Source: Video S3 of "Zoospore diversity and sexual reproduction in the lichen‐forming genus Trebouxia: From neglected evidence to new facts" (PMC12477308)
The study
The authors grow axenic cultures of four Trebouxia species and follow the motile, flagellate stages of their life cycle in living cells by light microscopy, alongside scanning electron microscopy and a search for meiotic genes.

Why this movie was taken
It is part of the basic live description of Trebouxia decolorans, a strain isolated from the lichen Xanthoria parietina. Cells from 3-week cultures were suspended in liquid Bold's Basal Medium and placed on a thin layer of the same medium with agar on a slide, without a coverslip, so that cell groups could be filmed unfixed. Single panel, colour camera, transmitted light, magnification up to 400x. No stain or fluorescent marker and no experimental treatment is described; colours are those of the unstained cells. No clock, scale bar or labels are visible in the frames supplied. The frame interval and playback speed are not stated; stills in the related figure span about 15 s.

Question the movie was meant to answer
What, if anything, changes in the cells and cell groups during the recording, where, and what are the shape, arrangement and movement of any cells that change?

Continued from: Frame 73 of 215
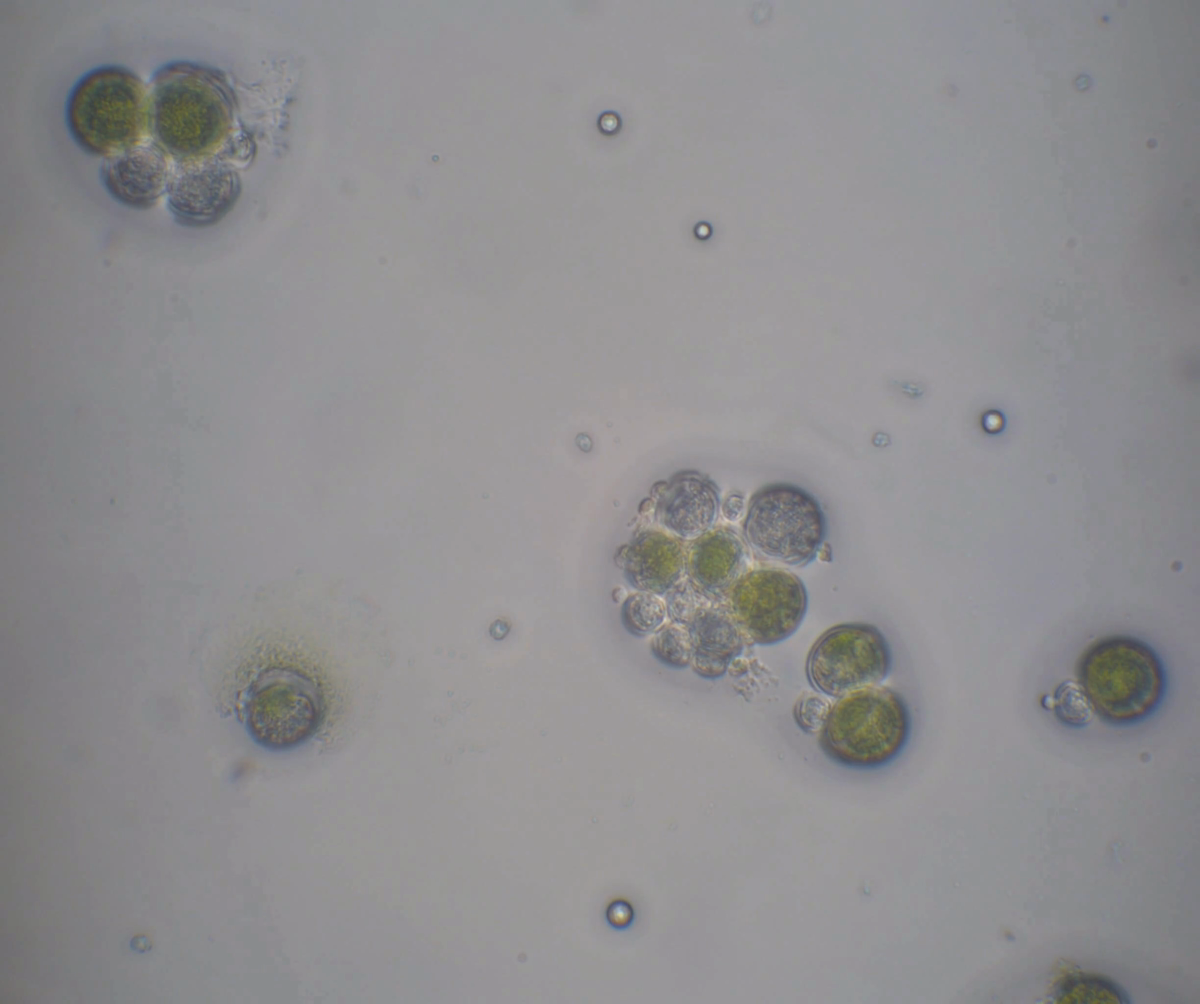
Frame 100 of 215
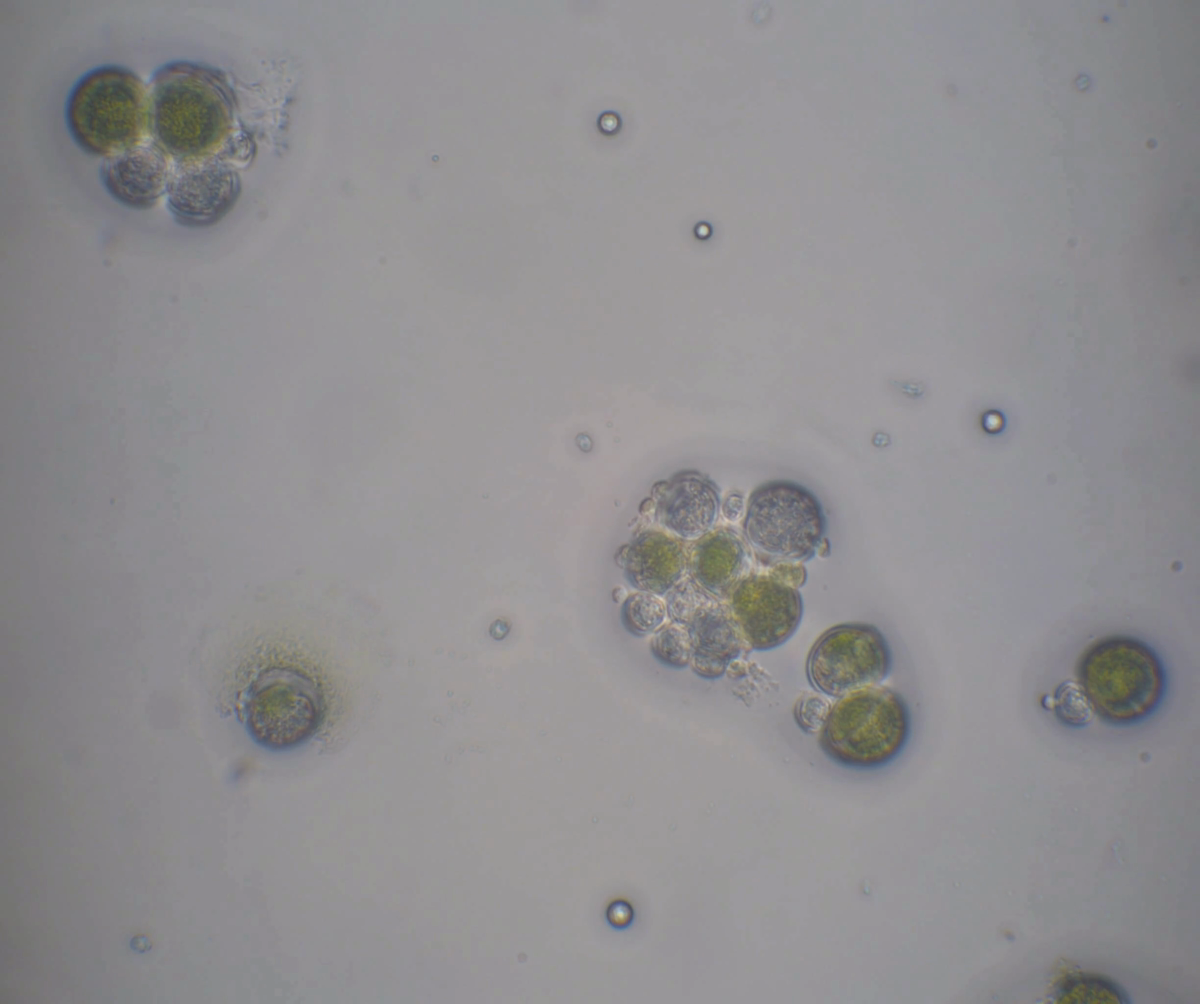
The large mottled cell has opened: its wall gives way on the side facing the big colourless cell, and part of its contents pushes out. The breach is abrupt, appearing within a single frame step at frame 78. In that step small granular pieces stand outside the wall and the colourless cell is shoved away by about 4% of its diameter. The push reaches about 5% by frame 84, while the mother cell shifts slightly the other way, so the contents were probably under real pressure. The colourless cell then begins to settle back and growth of the extruded part slows greatly up to frame 100. That part becomes a pale green, rounded lobe with a smooth edge by about frame 86, so something, perhaps a thin inner wall layer or gelatinous vesicle, probably still holds it together.

The contents, still until now, change pattern throughout the cell at the breach and keep shifting afterwards. Opening therefore seems to unlock them, as they flow toward the hole or take up water and swell. The opening supports the sporangium reading, with daughters likely moving into the lobe. However, no individual daughter or flagellum is resolved, so osmotic bursting of an undivided cell remains possible. Most green contents are still inside, nothing swims free, and the other cells are unchanged.

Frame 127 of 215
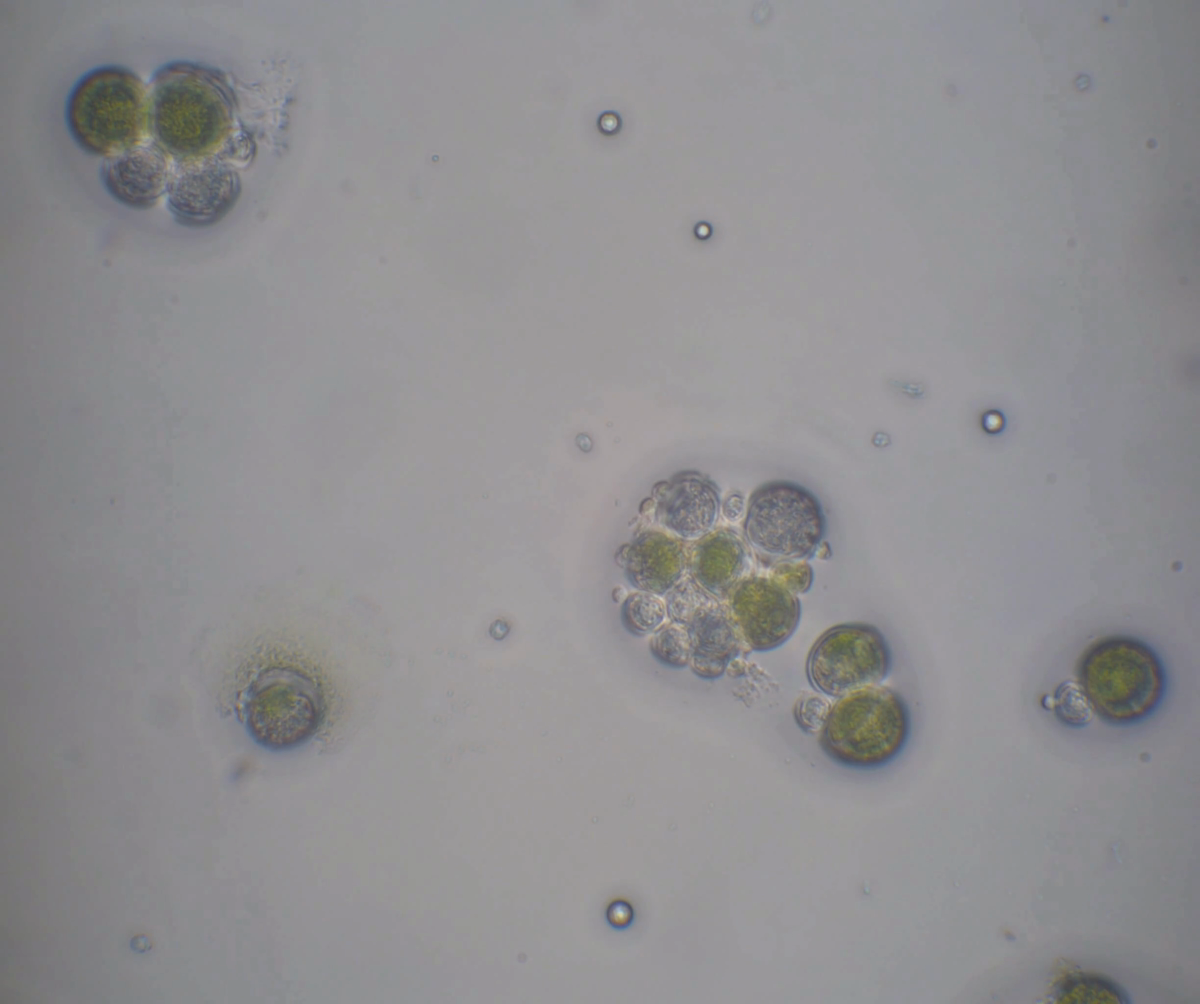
The opened cell keeps emptying into the lobe, slowly, and the lobe's boundary is holding. Since frame 100 the lobe has bulged further from the breach and turned from pale to distinctly green, mostly in the later part of the interval, so pigmented contents are now following the first, paler material out. It keeps a smooth, rounded outer edge and nothing disperses from it, which strengthens the idea of an enclosing vesicle or thin inner wall layer. The colourless cell and the small body at its side, both lifted when the wall broke, settle back toward their starting places as the lobe grows. The lobe is therefore expanding mainly into the open medium, and the push between the two cells is easing.

The mother cell keeps almost its full size, but its free edge draws in slightly, as expected if contents and pressure are passing through the opening. Its contents now look like small, fairly even lumps, and the lobe holds similar patches. This favours packed daughters over a burst, undivided protoplast, where I would expect spilling, though no single daughter or flagellum is resolved. Nothing swims free, and the other cells stay unchanged.

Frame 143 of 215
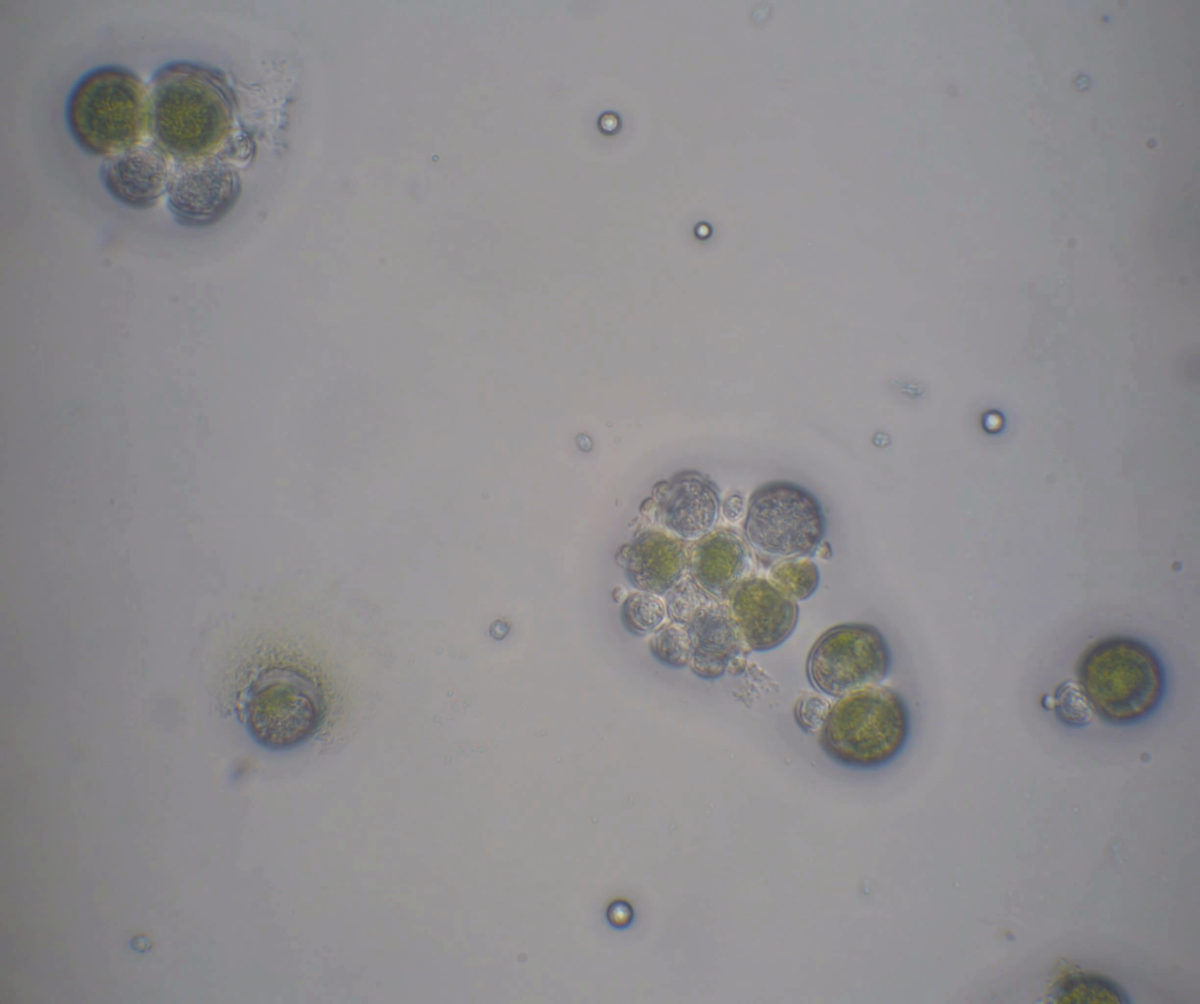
The sporangium keeps passing its contents into the vesicle-like lobe, which grows gradually across this interval with no sudden burst. The lobe has become a fuller, rounder sac that narrows toward the breach. Green patches now fill most of it, where earlier they were confined to parts of it. The mother cell's free edge draws in slightly again, which fits material leaving a wall under falling tension. It shrinks little for the volume the lobe has gained, so water uptake by a swelling matrix probably adds to the transfer.

The smooth outer edge still holds and nothing leaks from it, so a thin inner wall layer or gelatinous envelope remains the best explanation. The patchy contents of both compartments still favour packed daughters over a burst protoplast, but no separate daughter or flagellum is resolved, so active swimming into the lobe cannot be told from passive pushing. No cell swims free, and the neighbouring cells do not change.

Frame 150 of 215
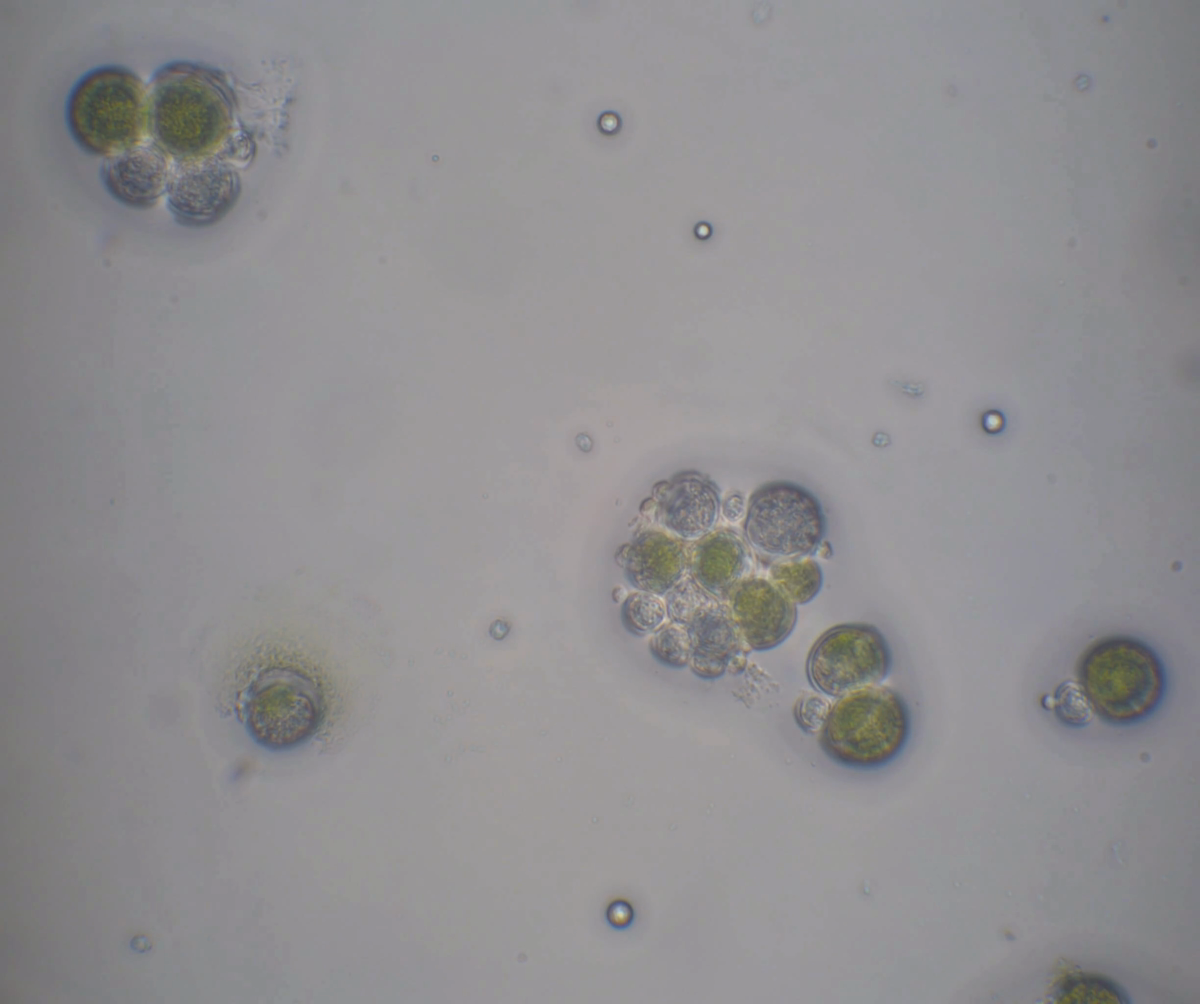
The sporangium is still transferring its contents into the sac, and this brief interval continues the slow phase. The sac bulges a little further into the medium and along the mother cell's flank, and its green patches now spread more evenly, leaving only the side near the breach pale. The mother cell's free edge draws in slightly again, and a pale rim separates its green contents from the wall there. The contents are therefore probably retreating from the far wall toward the opening as one coherent mass, which fits a thin envelope or gelatinous matrix around all the daughters, slipping out through the breach.

The mother cell's remaining contents look finer and more even, as expected if packed small cells have more room, though focus could contribute. No daughter or flagellum is resolved, so swimming cannot be separated from swelling pressure. The sac stays sealed, no cell swims free, and neighbouring cells do not change.

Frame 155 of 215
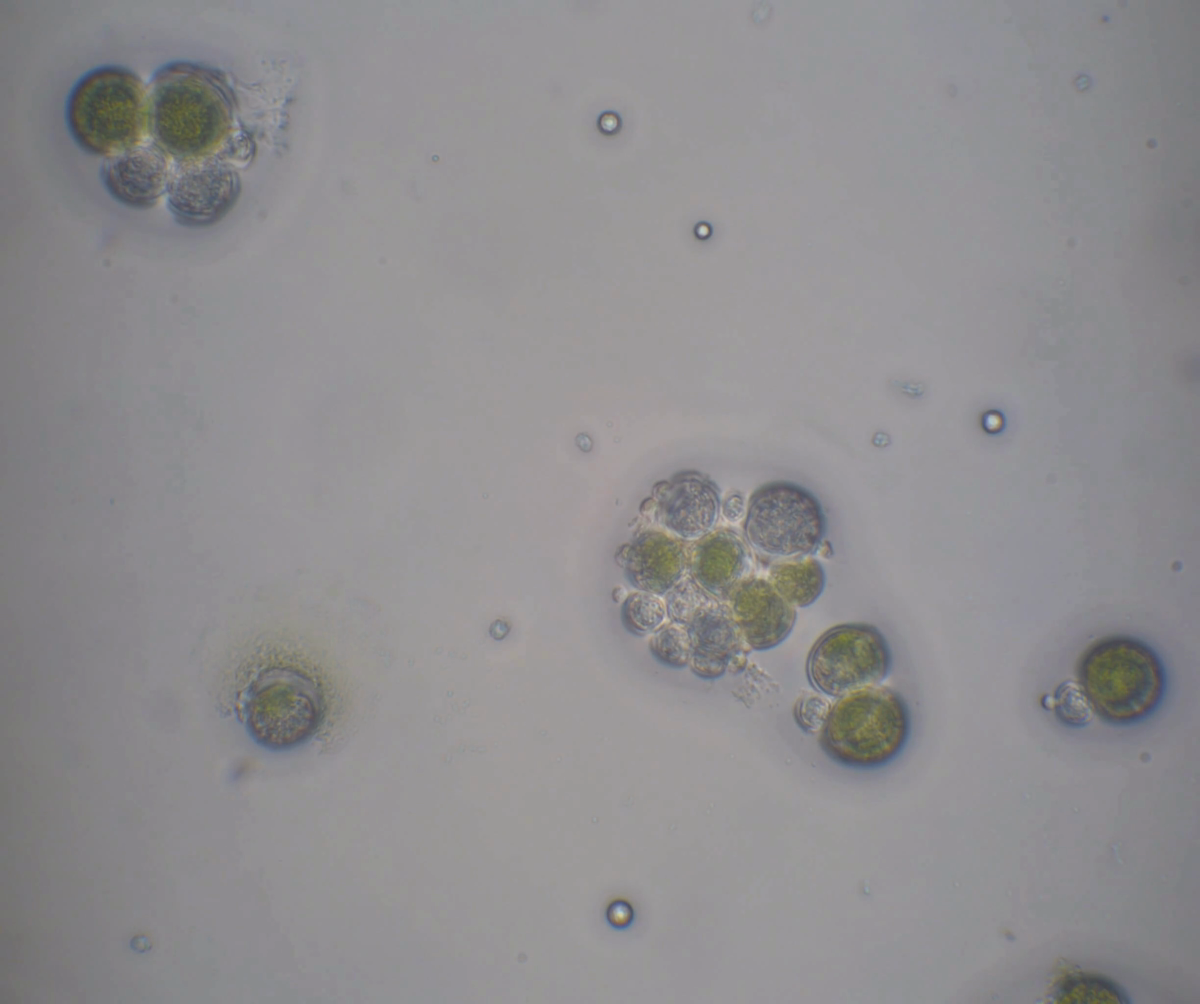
The sporangium is now visibly emptying on its free side, so transfer into the sac seems to be gathering pace. The sac bulges a little further over only five frames and is now green almost throughout. Inside the mother cell, the side facing the open medium has turned pale and greyish with faint curved streaks, while dense green contents remain in the half next to the group and near the breach. The wall barely draws in, so it is behaving as a fairly stiff shell from which the contents withdraw, with liquid probably filling the vacated space.

This extends the pale rim seen at frame 150 and favours a mass of daughters sliding out inside an envelope. The curved streaks could be folds of that envelope or of an inner wall layer, though shifted focus is possible. The sac remains sealed, no daughter or flagellum is resolved, nothing swims free, and the neighbouring cells stay unchanged.

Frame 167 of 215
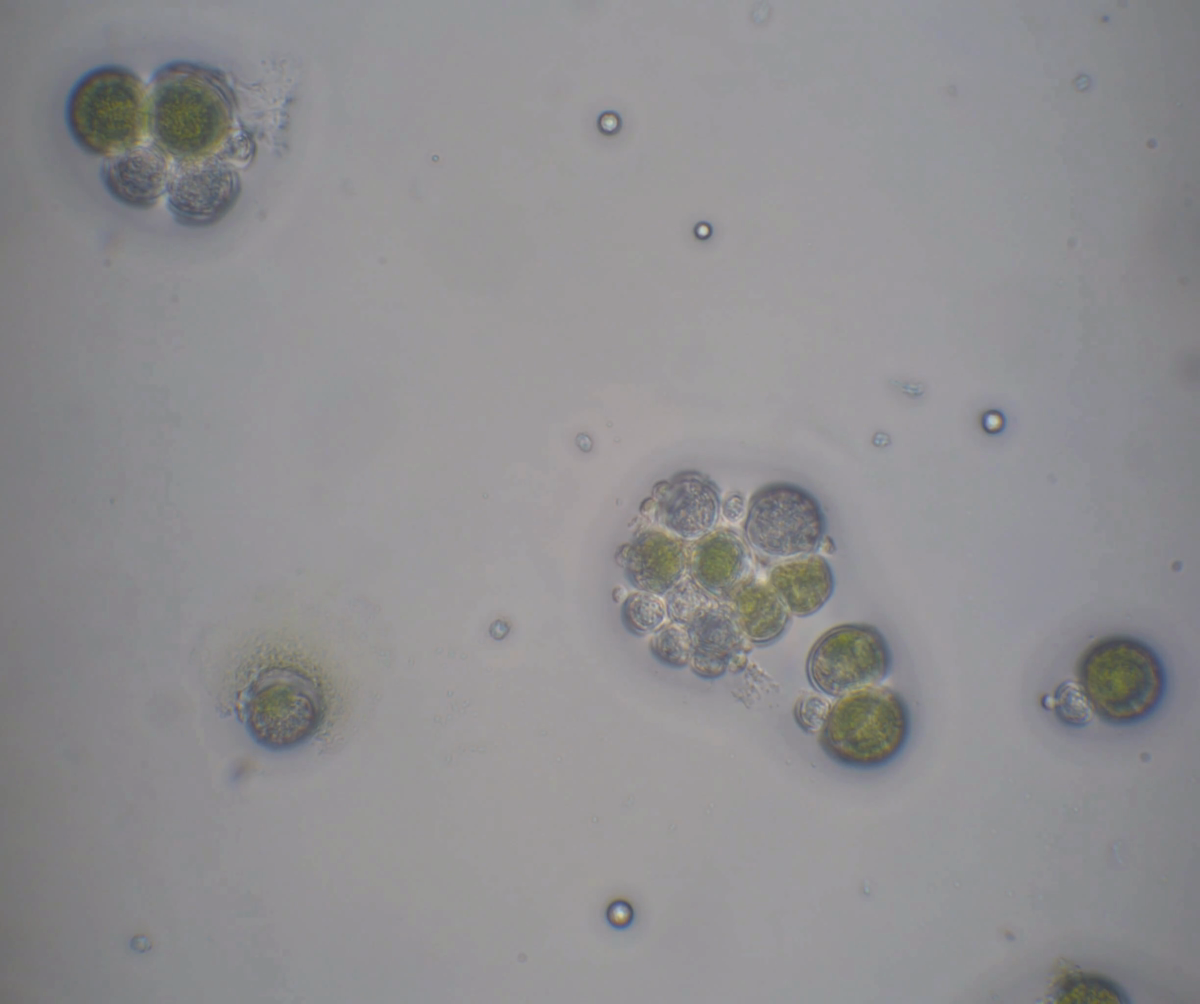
The sporangium has now passed roughly half its contents through the breach, and the transfer is steady rather than explosive, though its pace is rising. The sac keeps growing over these twelve frames until it is about as large as what remains in the mother cell, and the two form an hourglass around a narrow neck. The sac expands toward the open medium, where the small body beside the colourless cell is driven outward along that cell's flank. The colourless cell itself keeps settling back toward its starting place, so the sac is not pressing it away.

The mother cell's free edge has clearly drawn in, and the pale, streaked region there has given way to green lumps with a thin clear rim. This corrects my stiff-shell reading at frame 155: the wall seems to be recoiling, or collapsing, as it empties, and the pale region was not lasting empty space. Elastic recoil may therefore help swelling matrix drive the transfer.

Lumps and short streaks keep rearranging in both compartments, as packed daughters would, but no flagellum or separate cell is resolved. The sac stays sealed, nothing swims free, and the other cells are unchanged.

